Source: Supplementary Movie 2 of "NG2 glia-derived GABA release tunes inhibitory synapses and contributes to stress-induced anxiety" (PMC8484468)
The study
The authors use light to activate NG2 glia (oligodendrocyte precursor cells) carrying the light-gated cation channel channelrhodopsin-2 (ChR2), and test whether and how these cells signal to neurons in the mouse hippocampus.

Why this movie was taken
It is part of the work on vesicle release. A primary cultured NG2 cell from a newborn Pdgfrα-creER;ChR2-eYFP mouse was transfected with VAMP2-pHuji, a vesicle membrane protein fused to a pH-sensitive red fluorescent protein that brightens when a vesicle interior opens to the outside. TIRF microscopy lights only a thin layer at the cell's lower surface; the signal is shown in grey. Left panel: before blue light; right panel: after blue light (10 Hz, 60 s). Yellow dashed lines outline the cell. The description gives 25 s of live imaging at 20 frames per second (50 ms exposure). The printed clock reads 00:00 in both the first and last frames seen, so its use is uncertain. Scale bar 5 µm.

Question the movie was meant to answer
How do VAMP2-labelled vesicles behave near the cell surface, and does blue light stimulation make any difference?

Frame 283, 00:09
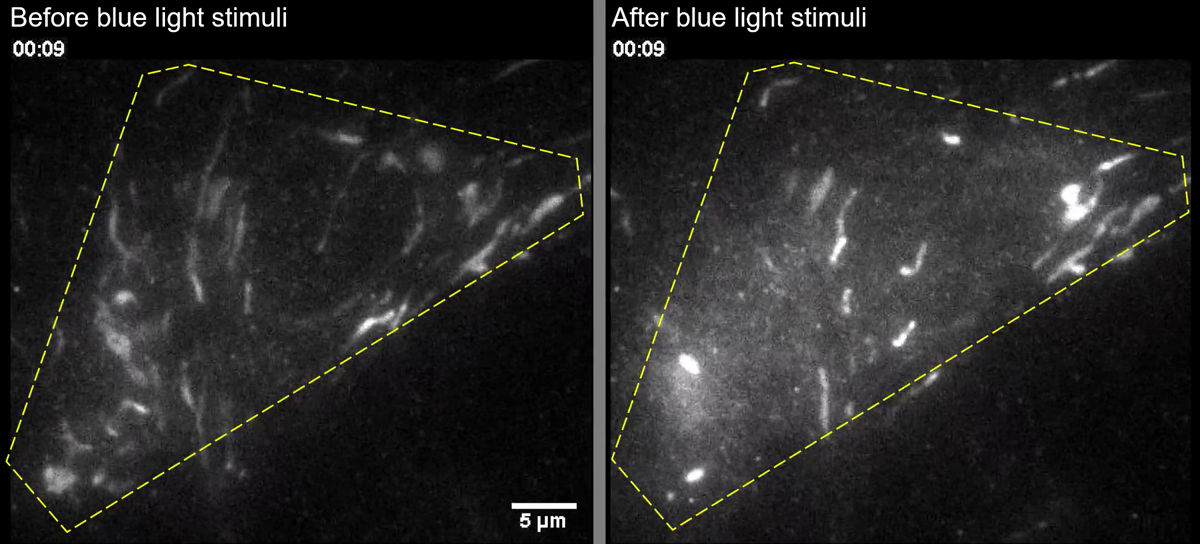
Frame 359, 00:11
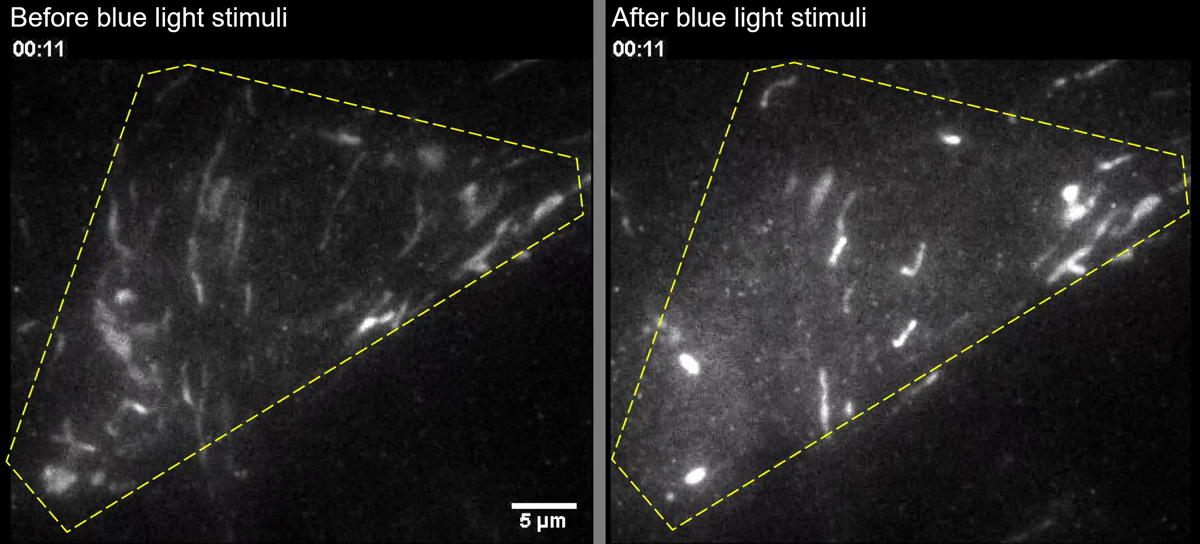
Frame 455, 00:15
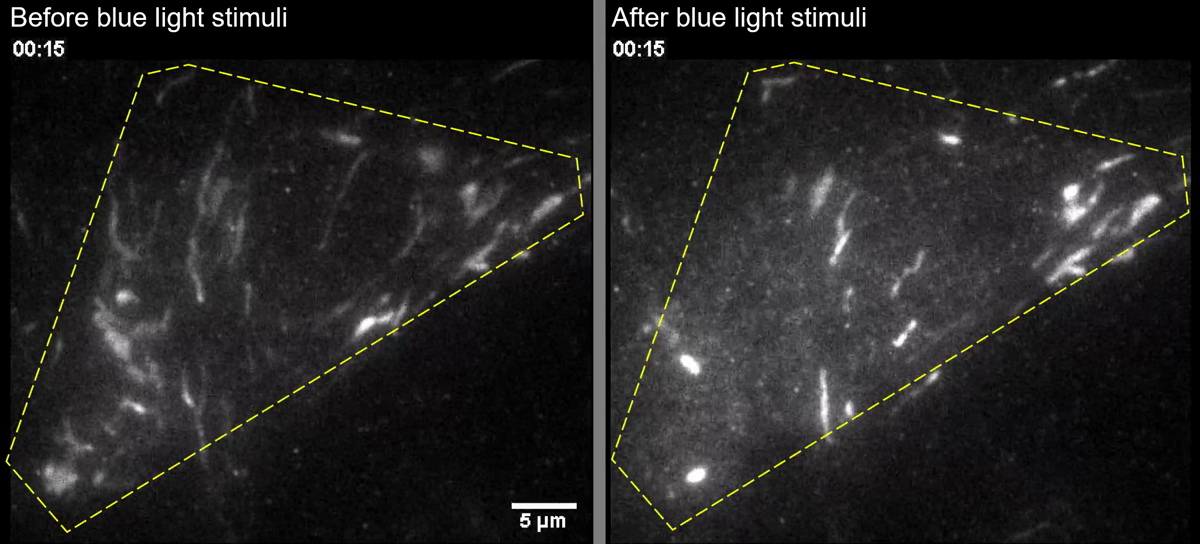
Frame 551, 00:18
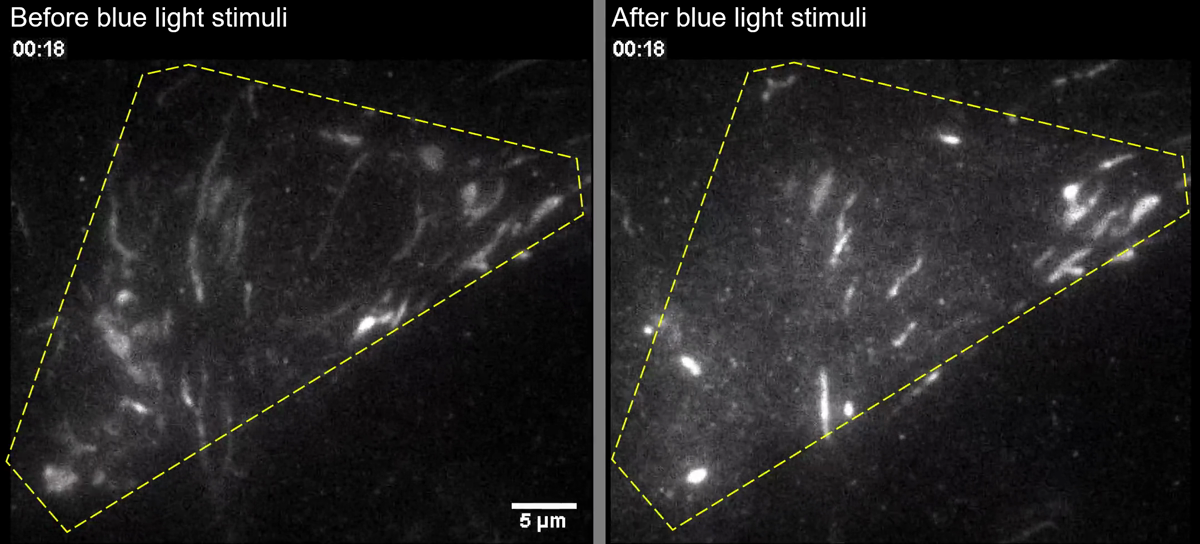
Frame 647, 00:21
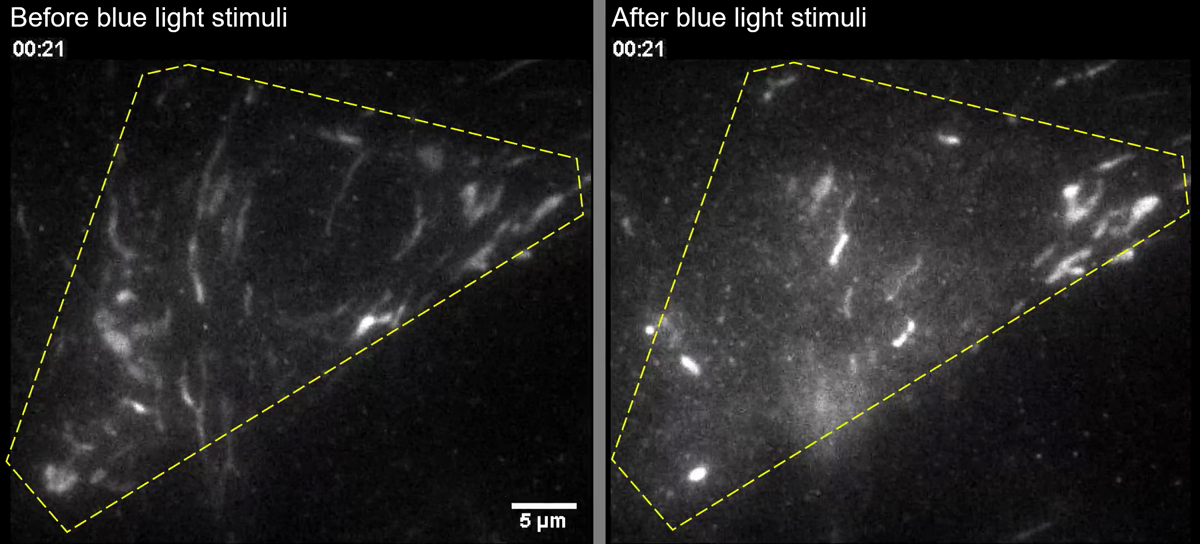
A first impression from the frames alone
Clouds spread too fast for VAMP2 in membrane; a freed soluble pHuji fragment could explain them. The flank cloud widens within half a second at a rate the notes put above 10 µm² per second, well beyond the membrane-protein values they cite, and the tubule halo also broadens very quickly. A speculative alternative to many fusions or membrane movement is that some pHuji has been cut from VAMP2 inside endolysosomal compartments. On fusion it would escape as soluble protein into the thin gap between cell and glass. Several red fluorescent proteins are known to resist lysosomal degradation; whether pHuji is cleaved here is unknown. This would fit large compartments, wide clouds and rapid decay. A slower residual veil could be intact VAMP2 in the membrane.

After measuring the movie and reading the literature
Fast glowing clouds after light, cause still open
In one movie of one glial cell, large glowing clouds appeared and spread quickly after blue light and none appeared before it, but the images cannot tell whether the glow is the whole membrane protein or a freed, soluble piece of it.

What could not be done comes first. The tests that would settle the cause are a blot for free pHuji, a lysosome marker, fluid-phase dextran release and bleaching of surface VAMP2-pHuji. None can be run on a movie, and no other movie shows this experiment. The image tests that could be run conflict.

Seen: in one cell, diffuse patches opened after blue light. At frame 283 a patch about 2 µm in Gaussian radius appeared below a bright streak and widened. From frame 623 a tubule at the long edge dissolved into a halo. I modelled seven such brightenings after light and detected none before. The order was fixed, so light as the cause is untested.

The apparent widening was 17.2±2.6 µm²/s at the flank and 7.8±1.1 at the tubule. One of two named clouds therefore exceeds the stated 10 µm²/s.

Is that too fast for membrane? Starting from images after the rise, the spread fitted diffusion coefficients near 5 and 2-4 µm²/s, high for membrane but not absurd beside 5.8-6.2 for lipid in blebbed membrane. Allowing release to continue, the source to be wide and the cell edge to confine it, the best values were 10 and 20 for the two named clouds, and 10 or more in six of seven. Simulated data were recovered 14 of 14 times, yet real fits left 23-64% unexplained. For the flank, a wide source at 5 is nearly as good as 10. Values of 0.5 and of 90 both fit the named clouds worse.

So the evidence does not rule out a soluble fragment, and I withdraw an earlier argument that it did. The measured range lies between membrane protein and protein free in water, near that expected in cytosol (inference). Gaussian totals looked steady for about a second, but direct sums fell. An absorbing edge suited the tubule and a reflecting edge the flank. The suggested slow remnant was not separated.

I still put intact VAMP2-pHuji from large, slowly emptying compartments first, at about 40%, because spreading after VAMP2 fusion is known in this lineage (PMC9508103). A soluble fragment, in the gap or cytosol, totals about 35%. Cleavage is documented for mCherry lysosomal fusions, but I found nothing on VAMP2-pHuji.

The paper counts point-like fusions in Fig. 5l-m and discards spots over 100 pixels. It neither shows nor measures these clouds in the parts I read. What is left as new is their size and timing in one cell.

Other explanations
1. Soluble pHuji fragment escaping into the cell-glass gap (the reader's idea), about 18%.
- For: high best D in 6 of 7; D=90 best in 4 of 7 in the simpler model; falling direct sums; mCherry fusion cleavage in lysosomes is documented (PMC3931630).
- Against: for the 2 named clouds D=90 fits worse than 10-20 (0.328 against 0.229; 0.636 against 0.580); little added signal 2.5 µm outside the drawn edge (5 against 50), though light leaving the thin layer could hide it. No cleavage evidence for VAMP2-pHuji.

2. Soluble pHuji leaking into the cytosol from damaged compartments, about 17%.
- For: the 2 named clouds fit best at D of 10-20 within the cell boundary, close to cytosolic fluorescent protein (20-30, established knowledge).
- Against: no evidence of damage; fits are poor; no test of compartment rupture.

3. Several fusions, or fusion above the lit layer, making a wide blurred source, about 17%.
- For: wide first frame; centre offset about 2 µm from the streak; flank flares repeatedly.
- Against: single coherent onset at f283.

4. Display, focus or time-base artefact, about 8%. Against: local onset. For: unexplained veil loss at f131-171 in all distance bins (94→50 thousand).

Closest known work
Nearest: PMC9508103 (opened). VAMP2/3-pHluorin full fusion with radial spreading in cultured oligodendrocyte-lineage cells, scored within 250-500 nm. Left as new here: clouds several µm wide, in 1 NG2 cell, seen only after blue light; mechanism unknown.
Others opened:
- PMC5525284: model of prolonged release plus membrane diffusion after TIRF fusion; TfR and Langerin, no clouds.
- PMC3931630: lysosomal cleavage frees mCherry from NPC2 and TPP1 fusions; not pHuji or VAMP2.
- PMC4474633: NPY-pHuji, a soluble cargo, in granule exocytosis; not a cleaved tag.
- PMC4265843: membrane diffusion benchmarks.
- PMC11580022: fast membrane tension equilibration in bipolar terminals; untested here.
- PMC12709255: VAMP2 in the fast-recovering FRAP group; no coefficient in passages read.
- PMC9946447: VAMP-dependent exocytosis in OPCs; the one passage returned has no TIRF data.
No VAMP2 diffusion value for this cell type was found.

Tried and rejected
- My first reading, that a soluble fragment spreads 10-20 times too fast to fit, assumed release had ended. It is withdrawn: models with continuing release do not support it.
- My earlier 'signal is conserved for a second' rested on Gaussian totals; direct sums decline.
- A check simulation: D=0 favoured by shared baseline noise; discarded except for its sums. A check gave no output.
- A check strict-mask flank fit after 0.3 s gave D=69 then diverged; unusable, but it does not favour slow spread.
- A check point-source model pushes D to the grid limit and lacks source width and boundary; superseded by a check.
- Fast plus slow mixture: almost all weight went to the fast part in 6 of 7 (0.98-1.00) and 0.89 in the other, so the proposed slow veil was not separated.
- Edge test: absorbing edge best for tubule, reflecting for flank; not decisive because membrane signal also leaves the lit layer over the edge and the vanished tubule biases the baseline.
- Small-spot control: 528 before and 1669 after candidates, no visible widening; probably many moving vesicles.

